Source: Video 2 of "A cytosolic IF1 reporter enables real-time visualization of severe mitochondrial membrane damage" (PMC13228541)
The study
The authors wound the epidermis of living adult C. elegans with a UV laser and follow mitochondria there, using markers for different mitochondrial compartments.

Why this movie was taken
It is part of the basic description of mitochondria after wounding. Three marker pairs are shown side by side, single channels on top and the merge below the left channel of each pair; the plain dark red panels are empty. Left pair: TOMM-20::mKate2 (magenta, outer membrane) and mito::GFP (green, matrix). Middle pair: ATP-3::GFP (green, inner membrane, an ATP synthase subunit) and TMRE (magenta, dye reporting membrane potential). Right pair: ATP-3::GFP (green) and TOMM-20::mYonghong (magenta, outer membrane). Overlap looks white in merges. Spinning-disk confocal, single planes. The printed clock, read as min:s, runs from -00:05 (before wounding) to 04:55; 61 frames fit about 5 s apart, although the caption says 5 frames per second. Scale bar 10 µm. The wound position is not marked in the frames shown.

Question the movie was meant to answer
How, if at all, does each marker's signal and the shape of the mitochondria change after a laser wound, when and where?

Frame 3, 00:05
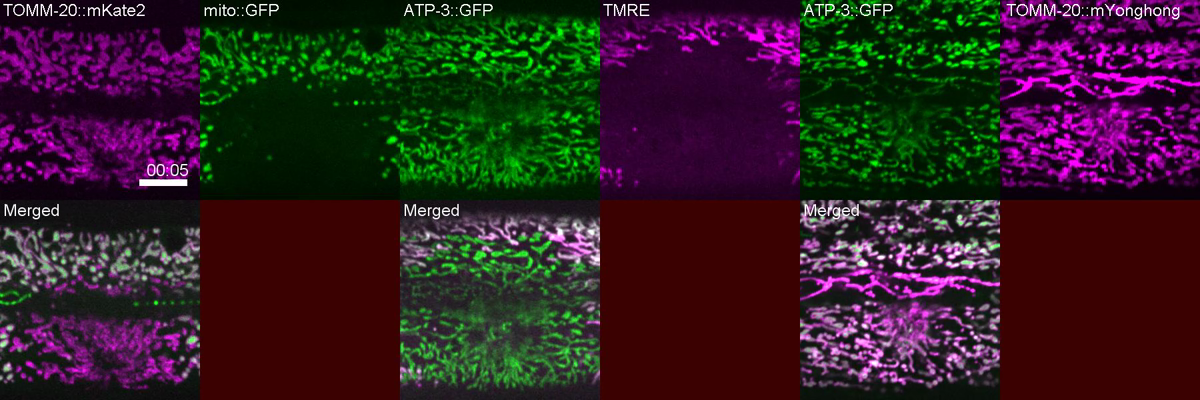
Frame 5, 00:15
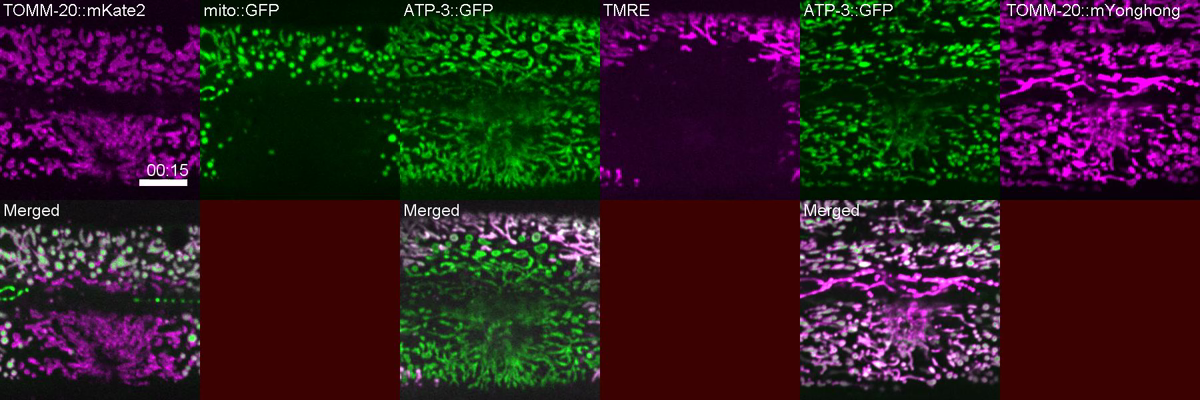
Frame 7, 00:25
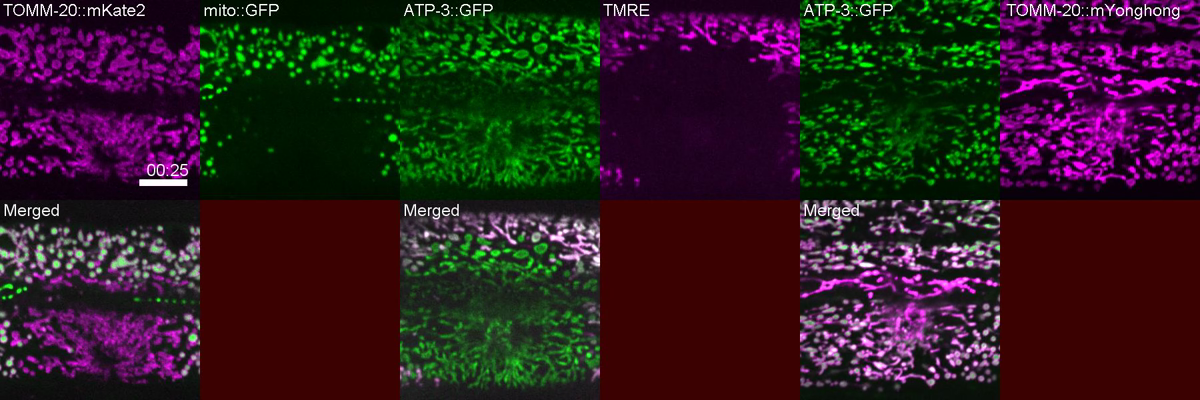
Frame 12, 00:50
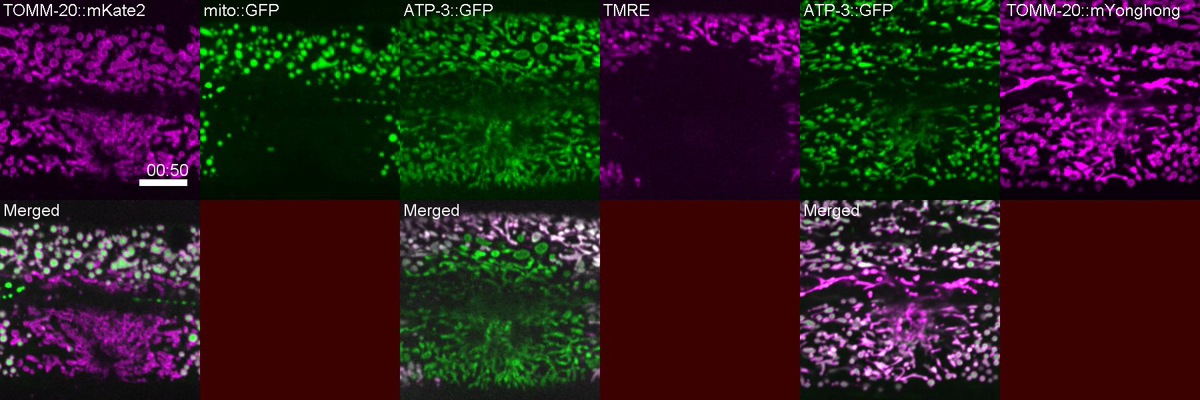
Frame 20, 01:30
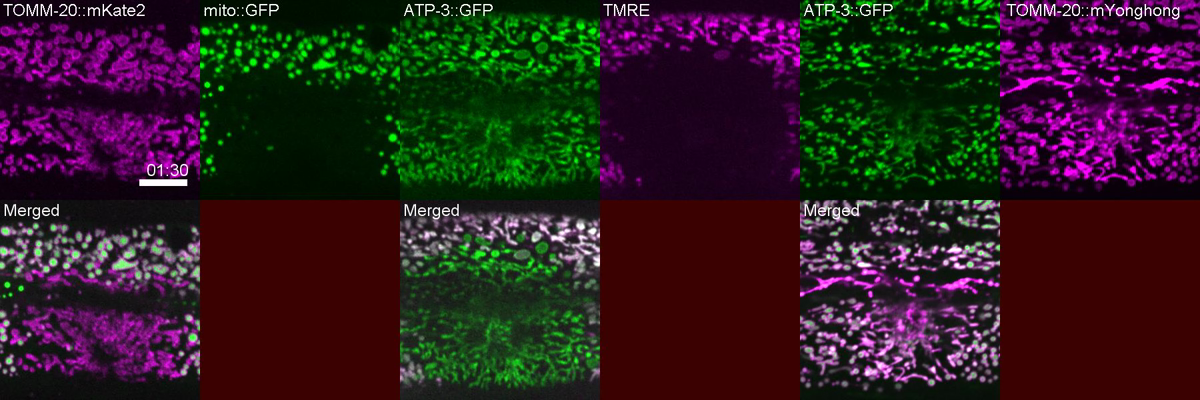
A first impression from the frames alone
Depolarised mitochondria fall into two shapes: swollen spheres near the border and thin tubules in the core. Seen: both groups lack TMRE after the wound, but only those near the border become ATP-3-rimmed spheres. Those nearer the wound stay thin, and some spheres later regain dye. In the first animal the comparable outer band keeps mito::GFP, while the thin core has lost it. Inference: swelling may mark an inner membrane that leaks ions but still holds proteins and osmotic pressure, while a widely opened membrane cannot swell. Swelling would then be a sign of possible recovery and not of terminal damage.

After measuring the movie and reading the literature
Swollen shape does not predict mitochondrial recovery
After a laser wound in worm skin, emptied mitochondria near the wound mostly stay irregular threads while many of those around them that keep their contents round up, but among those that lost voltage a round or swollen shape did not predict which ones recovered.

What could not be shown comes first. The reader proposed that a swollen shape marks a mitochondrion able to recover. In Video 1, where potential and matrix are seen together, it does not: of depolarised, matrix-holding mitochondria tracked for five minutes, 7/11 round and 11/16 elongated ones regained potential. In the original movie swollen bodies inside the border recovered at rates that change sign with the frame scored (1/5 vs 8/27 up to 4/6 vs 3/20). Of four large swollen bodies followed by hand, one recovered.

I also withdraw my earlier count of 24/35 against 0/11 linking a retained matrix to recovery. Random windows give the same pattern. With fixed sites, potential returned at 18/73 places that kept matrix GFP and 4/44 that lost it, but at neighbouring places, 4/25 and 2/21, there was no difference. Distance from the wound may therefore explain fate: recovery fell from 7/29 to 2/42 to 0/37 with depth.

What remains is about shape. The large spheres at the edge of the dark zone are real, although scoring every body there gives no significant trend with distance. In Video 4, one animal, 1/16 mitochondria marked by the damage reporter MAI-1 were round against 12/23 unmarked ones within 3 µm (p = 0.005; 3/15 and 7/14 before wounding). Only about half of the unmarked ones round up, so rounding is common but not a rule.

This pattern is already pictured in the source paper. Fig. S2D shows MAI-1 threads in the matrix-empty zone beside round matrix-holding mitochondria, and Fig. 5 plots reversible against irreversible depolarisation. Other figures limit any simple rule: oligomycin gives swollen, weakly polarised rings without MAI-1, whereas enlarged mitochondria in two metabolic mutants carry it. A damaged body in Video 7 is round. Rounding itself is the known wound-induced fragmentation.

The association between an emptied matrix and a thread-like shape is seen. Its cause, including ion leak and osmotic pressure, is untested; studies in cells separate depolarisation from permeabilisation but used other insults.

One observation is not in the text or figures examined: a body stays swollen and dark for two minutes, then shrinks from 6.0 to 3.2 µm² as its ATP-3 signal doubles, while its neighbour is steady. It is a single event without a matrix marker. It suggests, and does not show, that swelling can end in either recovery or collapse. Overall this finding is largely explained by the source paper, and its new claim is not supported.

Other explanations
1. Distance (graded wound dose) sets matrix loss, shape and recovery together. For: recovery 7/29, 2/42, 0/37 with depth; border-matched sites do not differ, 4/25 vs 2/21. Against: a MAI-1-negative ring between MAI-1-positive threads; similar neighbours A and B end differently. Not excluded, about 40% as the main driver of recovery.
2. Known wound-induced fragmentation, defined as change to a rounded shape. For: a polarised band in V1 also rounds, TMRE round area fraction 0.05 at frame 12 to 0.31 at frame 30. Against: that fraction was already 0.25 before wounding (noisy); it does not explain body A, which enlarges while depolarised, or the collapse of B. Likely explains most rounding, about 60%, and is compatible with the kept claim.
3. Swelling leads to rupture (permeability-transition-like). For: one body, B. Against: A and the V7 body recover. About 35% that it occurs at all.
4. Segmentation, focus or drift. For: V1 shifted about 9 px between some frames, rings merge. Against for B: A is steady in the same frames. About 10% for the kept claim.
5. Bleaching of the core. Against: released matrix GFP raises cytosolic signal (Fig. S1C) and MAI-1 binds the core threads. About 5%.

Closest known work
Nearest: PMC13228541 (source, opened). Same: matrix-empty, MAI-1-marked threads beside round matrix-holding mitochondria (Fig. S2D), and the two fates (Fig. 5). Left as new: only the counts of shape against recovery, which are negative, and one swollen body that collapses.
PMC7044169 (opened at search terms): same tissue and wound; fragmentation defined as change from tubular network to rounded shape, MIRO-1- and Ca2+-dependent, with the local network destroyed. Differs: in the passages read, depolarised mitochondria are not split by matrix content.
PMC9647522 (opened at search terms): depolarisation precedes, and can occur without, high-conductance permeabilisation in Ca2+-treated cells; argues permeabilisation need not cause swelling. Differs in cause and system.
PMC13192729 (preprint, opened at search terms): K+ influx and pore opening swell mitochondria, FCCP depolarises without swelling. Pore opening there does swell, unlike the emptied threads here.
PMC6994599 (abstract only, not opened): swelling without depolarisation.

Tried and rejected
- Withdrawn: V1 24/35 vs 0/11. Random windows give the same pattern.
- V1 lost tracks as matrix loss: 19 of 46 tracks end early, with TMRE at the original site at the end in 1 of 19; disappearance may be drift or focus, so not used.
- V1 shape vs recovery: no effect, elongated bodies recover at least as often.
- Border-matched GFP-kept vs GFP-lost sites: 4/25 vs 2/21, no difference.
- Middle animal, bulk width and roundness against distance: not significant. Swollen vs unswollen recovery: sign varies; the favourable frame 30 alone is not used.
- Left animal, round fraction: fails to separate.
- Sudden mito::GFP losses in V1: 9 of 160 sites, mostly clustered on the right with TMRE lost together; probably movement.
- Late MAI-1 entry into V4 rings: 17 candidate sites, crops of six, no clear case.
- V1 fixed-pixel recovery, core 0.04 vs rim 0.24: confounded by movement.

